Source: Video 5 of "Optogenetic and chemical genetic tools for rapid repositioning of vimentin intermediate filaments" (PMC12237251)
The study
The authors build chemical and light-controlled tools that couple vimentin filaments to microtubule motors in cultured mammalian cells, and use them to test how vimentin relates to other cell structures over minutes.

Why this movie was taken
It examines vimentin and the endoplasmic reticulum (ER) together in a live U2OS cell. The cell expresses Vim-mCh-SspB (tagged vimentin, left panel), Halo-KDEL (ER marker, right panel) and iLID-GFP-GCN4-ppKin14, a minus end-directed kinesin that is not shown. Blue light makes iLID bind SspB, linking motor to vimentin. Both panels are shown dark on a light background; the boxed region is enlarged at the bottom left of each. Spinning disc confocal. The first 5 min are without blue light, then 25 min with whole-cell 488 nm pulses (500 ms every 4 s); a blue dot at top right marks the pulsing period. The clock (mm:ss) runs 00:00 to 30:00, about 10 s per movie frame (inferred from the frame count). Scale bars 10 µm, insets 4 µm.

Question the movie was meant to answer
What, if anything, happens to the distribution of vimentin and to the distribution and shape of the ER before and during blue light, and when?

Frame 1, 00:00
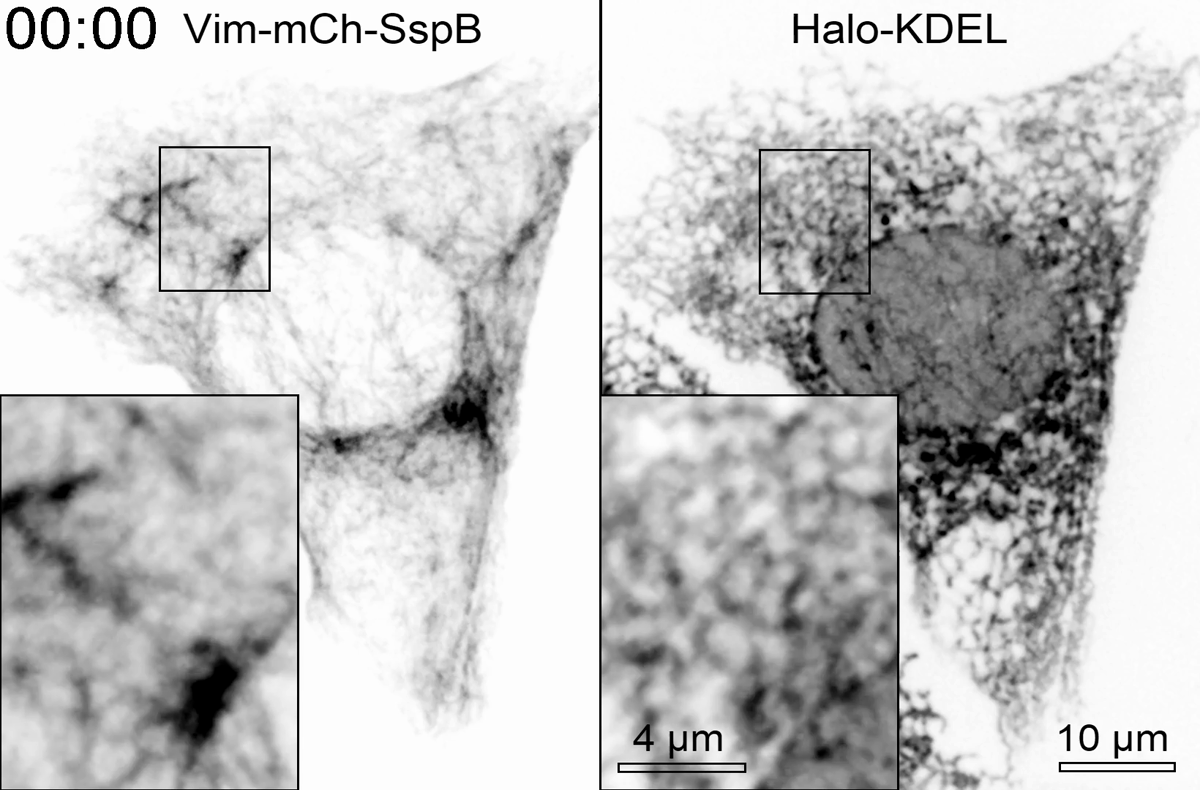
This U2OS cell is in its dark, uncoupled state: no blue-light dot is shown, so few motors should be linked to vimentin yet. Its vimentin forms fine filaments reaching almost to the cell edges, with dense bundles beside and below the nucleus and a few thicker clumps in the boxed region. Filaments also cross the nuclear area, probably passing over or under the nucleus.

The ER, marked by lumenal Halo-KDEL, is one continuous membrane system. It is crowded around the nucleus and opens into a polygonal mesh of tubules joined at junctions toward the periphery, most clearly in the lower extension. Vimentin's dense bundles partly overlap crowded ER, but this alone does not show attachment.

In other work, motors and growing microtubule tips extend ER tubules (PMC7090928), and vimentin anchors the crowded perinuclear ER through the ER protein RNF26 (PMC10505911). Here, light should make iLID bind SspB and recruit the ppKin14 motor, which walks to microtubule minus ends, usually concentrated near the nucleus in such cells. If vimentin and ER are coupled, ER membrane should be carried inward with the filaments. The ER outline could still stay spread, because tubules can grow out again, so movement of membrane and reach of the network are separate tests. The five dark minutes provide the baseline.

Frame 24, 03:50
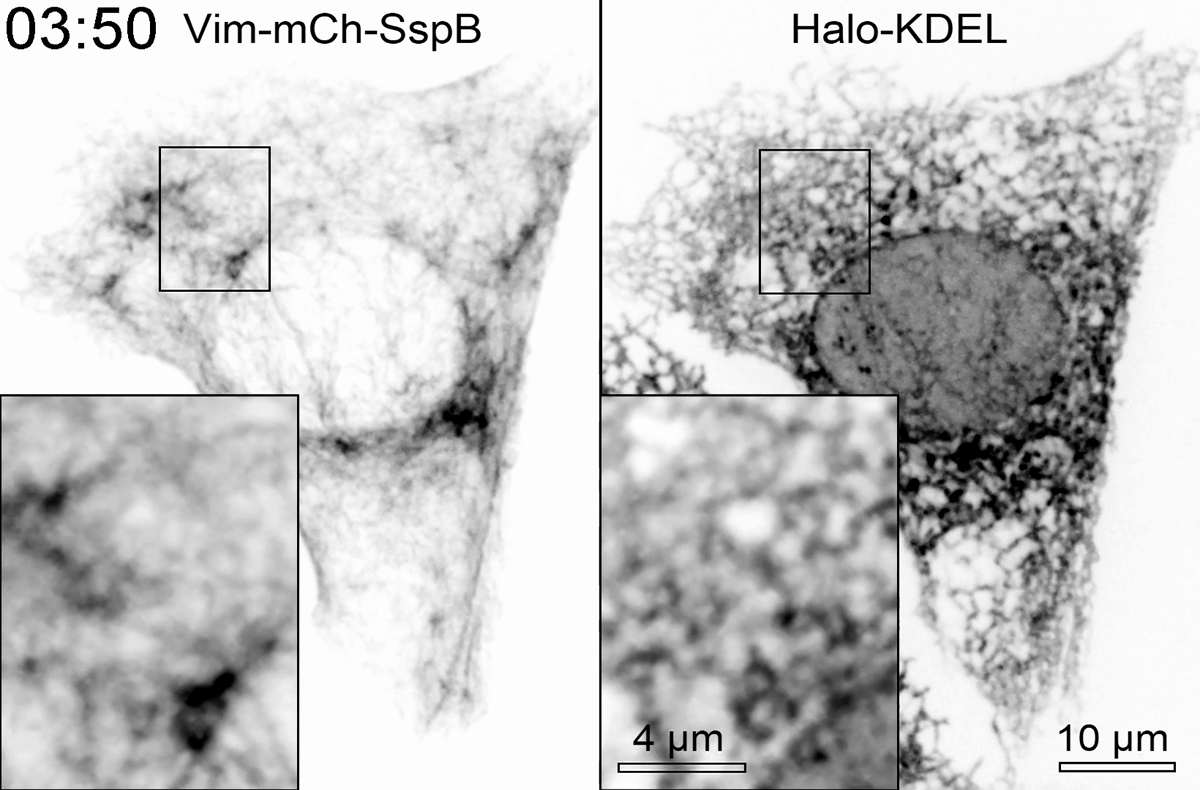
Without blue light, the cell keeps both networks spread, as expected while few motors are linked to vimentin. Vimentin still reaches the cell edges and keeps its dense bundles beside and below the nucleus, and neither network drifts inward by more than about 0.1 µm/min. In the boxed region its upper bundle gradually becomes more diffuse and the clump near the nucleus becomes smaller, probably through slow filament rearrangement.

The ER is more restless. Its tubules and junctions keep rearranging into new polygons, clearest in the lower extension, while the network as a whole stays extended and crowded around the nucleus. In the boxed region, a rounded ER-free gap is visible by about 01:40, becomes clearer by 03:20 and persists. Vimentin is also sparser at the same spot, so an unlabelled body, perhaps a vesicle or lipid droplet, may be excluding both networks, although a coincidental mesh opening is possible.

Fine ER remodelling is therefore part of the baseline. Local mesh changes after light starts will not by themselves show pulling by vimentin, but a sustained inward flow would, because none occurs here.

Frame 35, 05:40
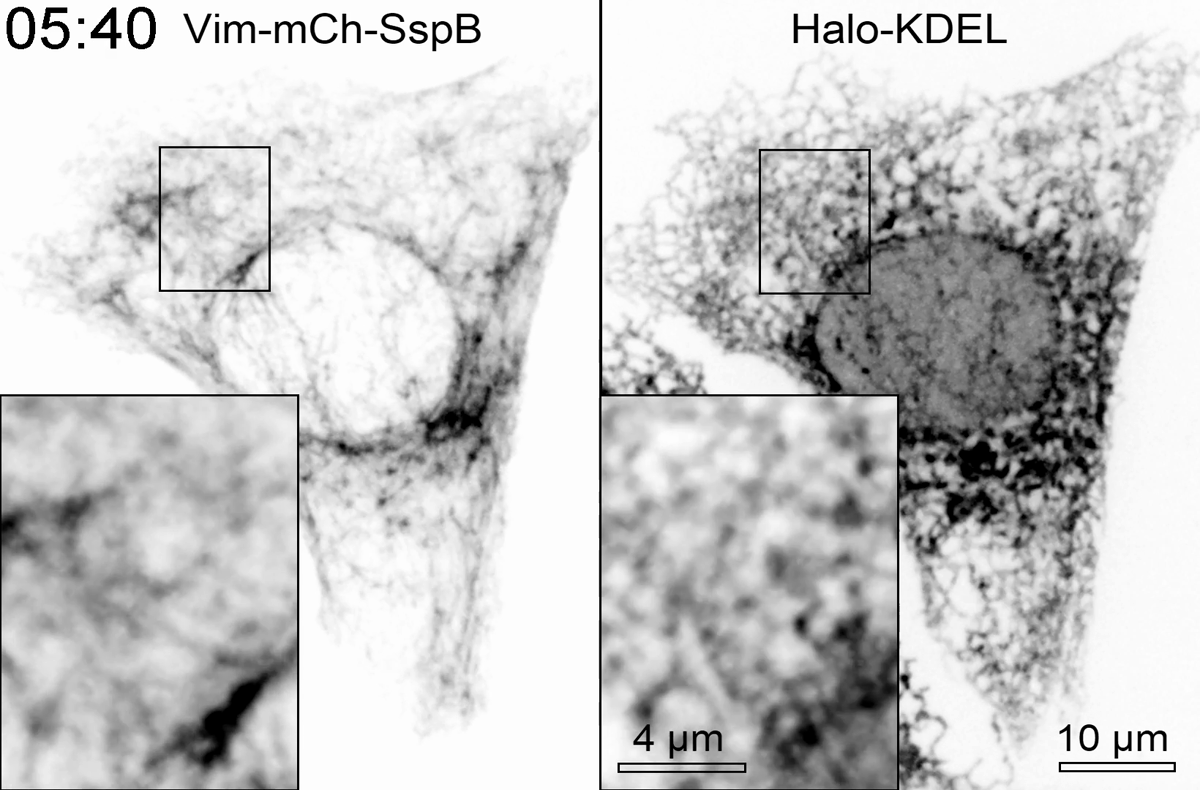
Vimentin begins to move within about 10 s of the scheduled start of blue light, probably because newly recruited ppKin14 is pulling filaments along microtubules. It is nearly still until 05:00, then its peripheral filaments run toward the nucleus at roughly 0.7 to 0.9 µm/min. By 05:20 the compact clump beside the nucleus in the boxed region is stretching out, and by 05:40 it is an elongated bundle along the nuclear edge, joined by a thin vimentin arc around the upper nucleus. Filaments still reach the tip of the lower extension, so retraction has only begun. The pulse-marking dot is not visible here, so I rely on the stated schedule.

The ER moves inward at the same moment. Its tubules and clumps travel in the same directions as nearby vimentin, at about 0.5 to 0.6 µm/min away from the nucleus, and in the boxed region the rounded gap shifts toward the nucleus and narrows. The ER of the neighbouring cell shows no such drift, so stage movement or ordinary remodelling cannot explain it. The simplest reading is that vimentin pulls the ER, through direct links or entanglement, although ppKin14 acting on ER directly is not excluded. The ER still reaches the cell edges.

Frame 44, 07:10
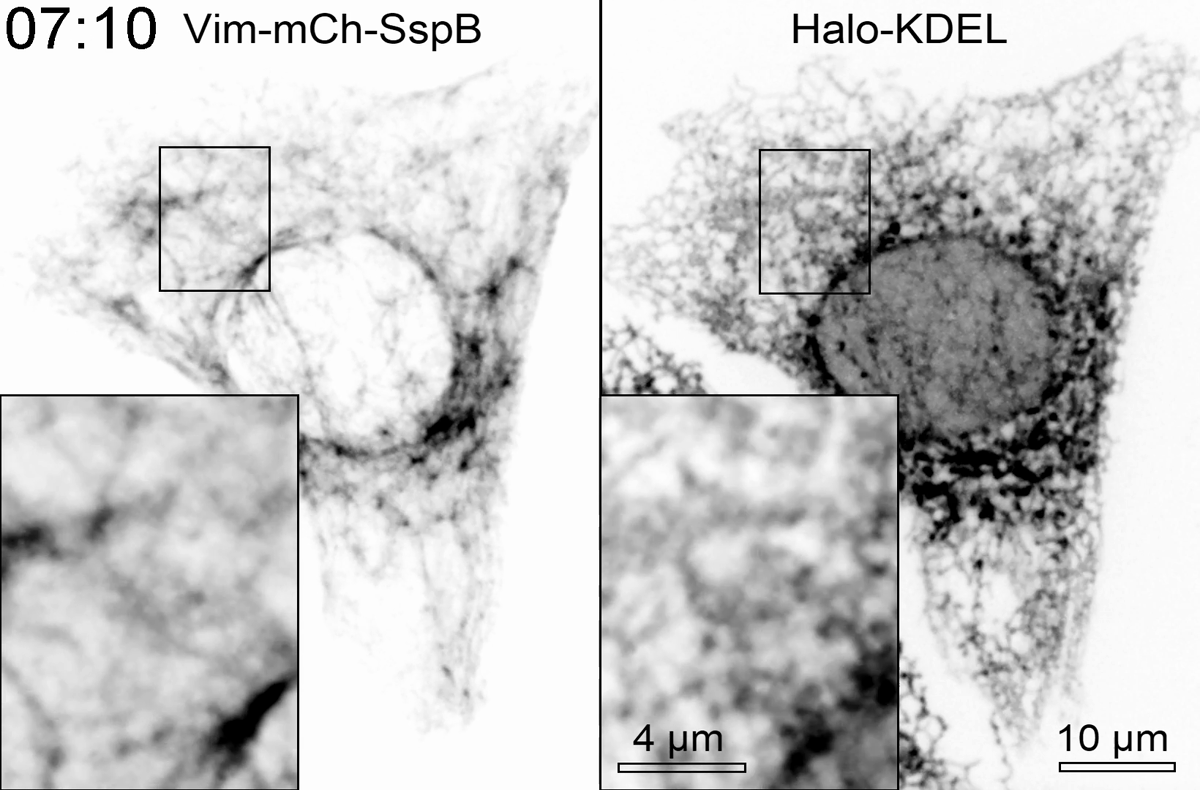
Vimentin is now gathering around the nucleus while its peripheral part thins, consistent with light-recruited ppKin14 pulling filaments toward microtubule minus ends. The haze of fine filaments in the boxed region clears, leaving separate strands, and the bundle on the nuclear edge slides with that edge toward the corner of the box. Filaments become sparser in the lower extension, and the dense bundles on the straight side of the cell draw closer to the nucleus. Some filaments still reach the tip of the extension, perhaps because crosslinks or other attachments resist the motors.

The ER is carried along. Its membranes keep flowing toward the nucleus in nearly the same directions as vimentin and a little more slowly, about 0.35 to 0.45 µm/min against 0.55 to 0.65 beyond about 6 µm from the nucleus. The crowded ER below the nucleus becomes denser and flatter, while ER signal in the upper periphery falls by about a fifth from its dark level. That match suggests broad mechanical coupling that slips.

The outline of the ER does not retract. Tubules still reach the cell edges, including where vimentin has thinned, so tubules probably extend or stay anchored at the margin while membrane behind them is drawn in.

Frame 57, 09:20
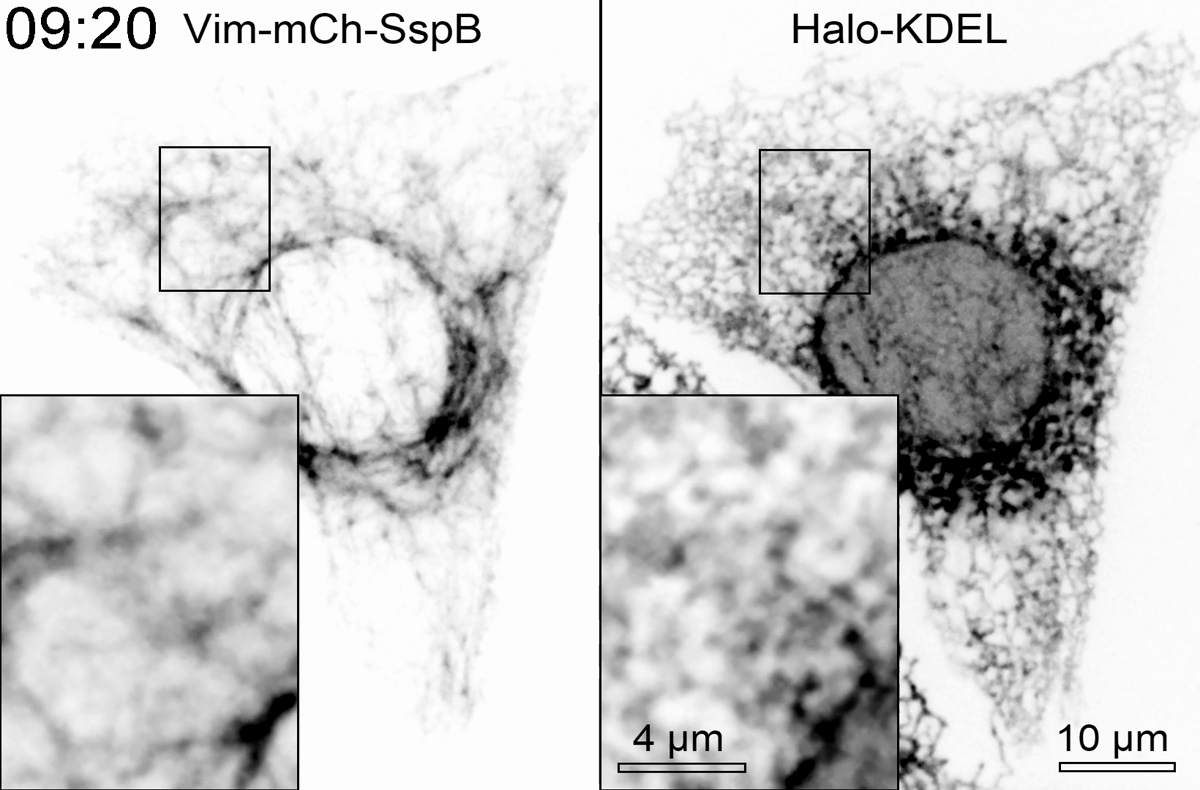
Vimentin keeps drawing inward and now forms a clearer cage around the nucleus, as expected if ppKin14 continues hauling filaments toward microtubule minus ends. Strands below the nucleus, which had splayed into the lower extension, gather into curved bundles that follow the nuclear outline, and the mass beside the nucleus becomes denser. The extension keeps only faint filaments, some still reaching its tip, so the collapse is steady but incomplete.

The perinuclear ER packs into a continuous crescent below and beside the nucleus, clearest from about 08:20, with an outer border near the new vimentin arcs. Membrane feeds it from outside: the ER still flows inward with vimentin, including in the boxed region, and the ER signal in the upper periphery is now about a third below its dark level. Peripheral tubules nevertheless form a mesh to the cell edges, probably because microtubules keep extending or holding them while their membrane is drained inward.

The nucleus begins to yield as well. Its outline becomes visibly smaller, with the upper edge and the edge on the cell's straight side moving inward as vimentin tightens there. Compression by the cage is the likely cause, though one optical plane cannot exclude a change in nuclear height or tilt.

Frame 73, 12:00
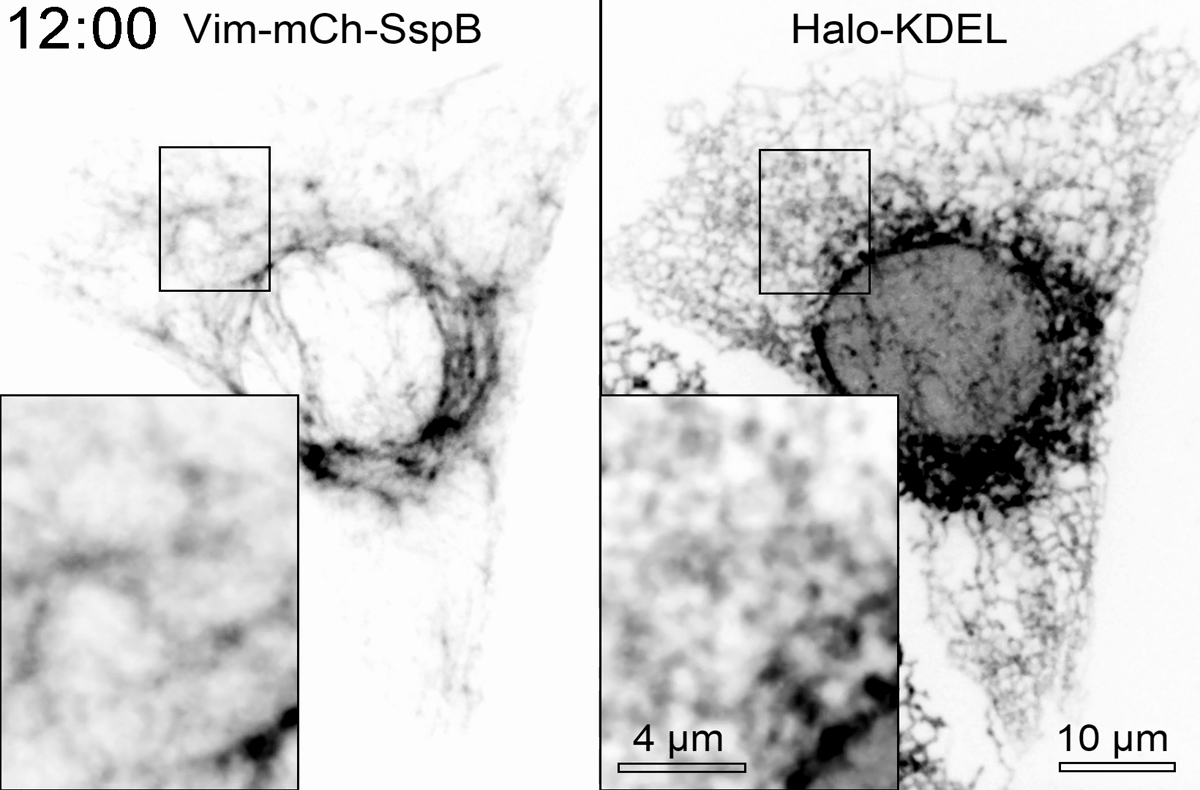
Vimentin's collapse continues but slows, as if ppKin14 has already moved the freer filaments and is now tightening a resistant, entangled cage. The curved bundles below the nucleus merge into a thicker, shorter band, strands beside it line up along the nuclear outline, and the lower extension loses most of its remaining filaments. On the boxed side of the cell a sparse network persists, its strands fading while drifting toward the nucleus at about 0.3 µm/min.

The perinuclear ER compacts alongside it. Below the nucleus, gaps between its elements close, most clearly by 10:40, leaving a nearly solid mass that stays dense to 12:00 where vimentin is also concentrated. Peripheral ER still moves inward, but now lags vimentin more, so the coupling is slipping or fewer filaments remain to pull on it. ER signal in the upper periphery has fallen about 40% from its dark level, although connected tubules still reach the cell edges. The network therefore keeps its reach while losing membrane to the cell centre.

The nucleus is squeezed further, with its upper edge displaced downward and its straight-side edge inward. In other cells, vimentin rings have been seen to deform nuclei (PMC6590062), which fits the tightening cage here.

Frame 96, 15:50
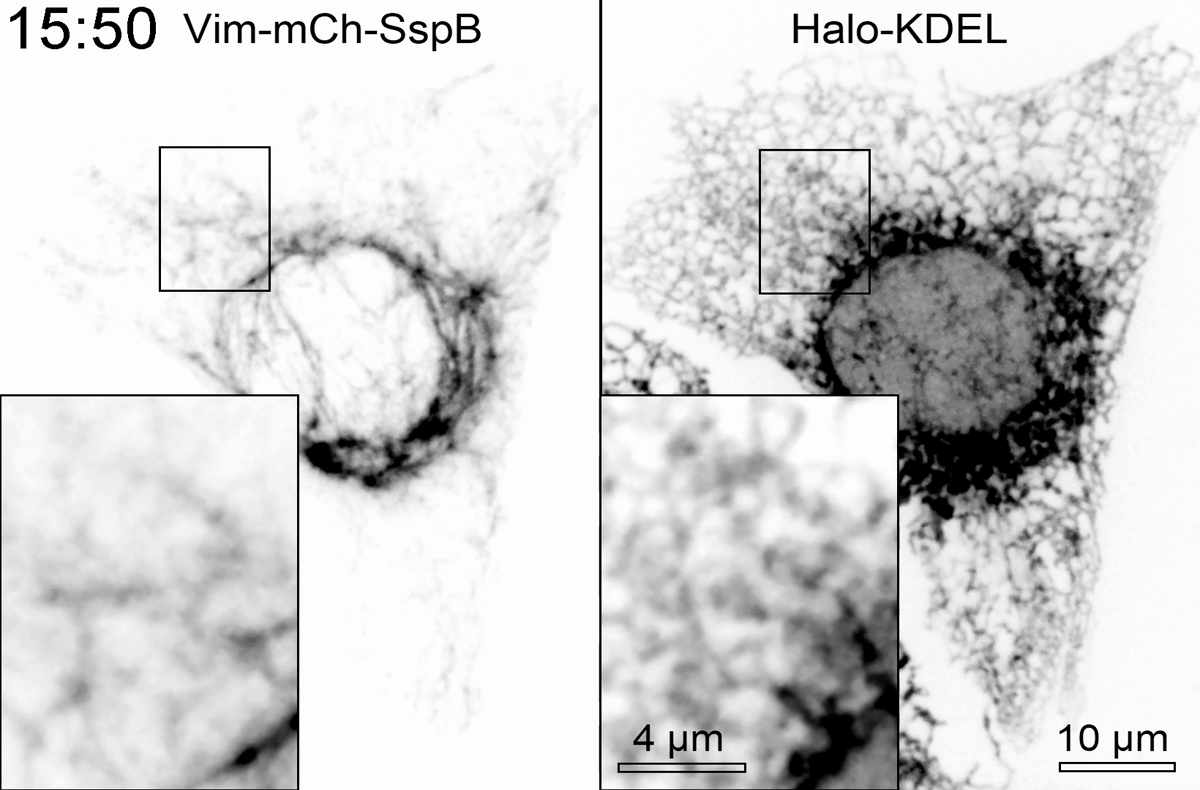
Vimentin is now mainly tightening its perinuclear cage, probably because ppKin14 has few loose filaments left to haul in and is pulling against an entangled bundle. Below the nucleus, loose outer strands are drawn into a smoother, thicker band, and filaments gather more densely along its upper side. The boxed network thins further. Its curved bundle gives way by about 13:20 to a fine, straighter strand that drifts slowly toward the nucleus, perhaps a filament under tension. A few faint filaments remain in the lower extension.

The crowded ER is densest near 13:00 to 14:00 and then stops gaining below the nucleus, while it thickens around the upper nucleus, making the zone more ring-like. The match with vimentin is not exact: below the nucleus, dense ER extends beyond the tightened band, and a small clump projects outward from about 14:00. This fits a coupling that slips, or entanglement, better than rigid attachment.

The balance in the periphery is turning. ER in the lower extension is sparsest at about 13:00 and then slowly refills, although vimentin there keeps disappearing, so outward tubule growth probably now outpaces the weakening inward drag. The nuclear outline continues to shrink slightly inside the cage.

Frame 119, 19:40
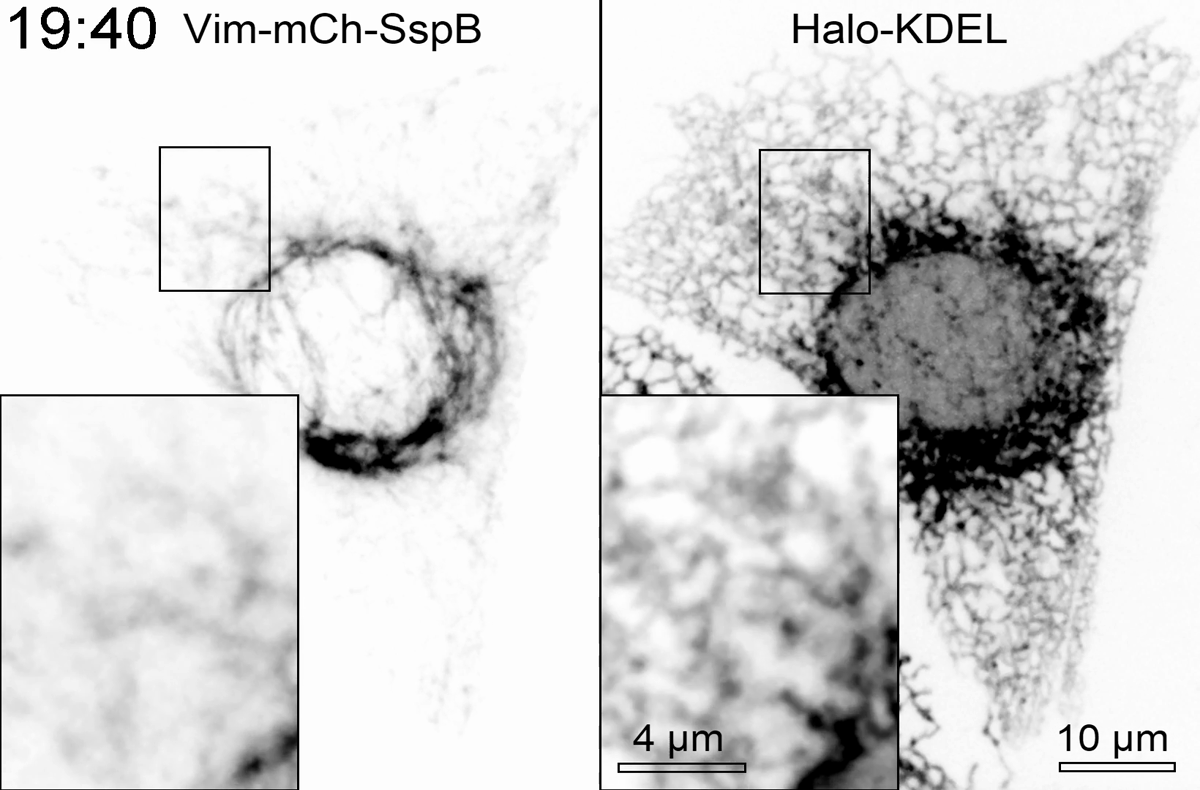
Vimentin is now close to its collapsed end state, and ppKin14 seems mostly to be tightening the cage rather than bringing in new filaments. The band below the nucleus becomes smoother and more compact, its outer edge moving about half a micrometre closer to the nucleus. The fine strand in the boxed region keeps drifting toward the nucleus as it fades, and bleaching could add to the fading. Only faint filaments remain in the lower extension.

The nucleus carries the load of this cage. By 19:40 its outline is roughly 3 µm shorter from top to bottom than before light, and the vimentin lining its straight-side edge has moved inward about 2.5 µm. Compression is the likely cause, with nuclear tilt or a height change as alternatives.

The dense ER below the nucleus also draws in, but its outer part loosens into separate tubules, many running outward from the nucleus. ER in the lower extension continues to refill, recovering much of what it had lost, with almost no vimentin present. Tubules are thus probably rebuilt along microtubules once little vimentin is left to drag them. In the boxed region the mesh opens further, and the large gap at its upper corner, already present at 15:50, persists.

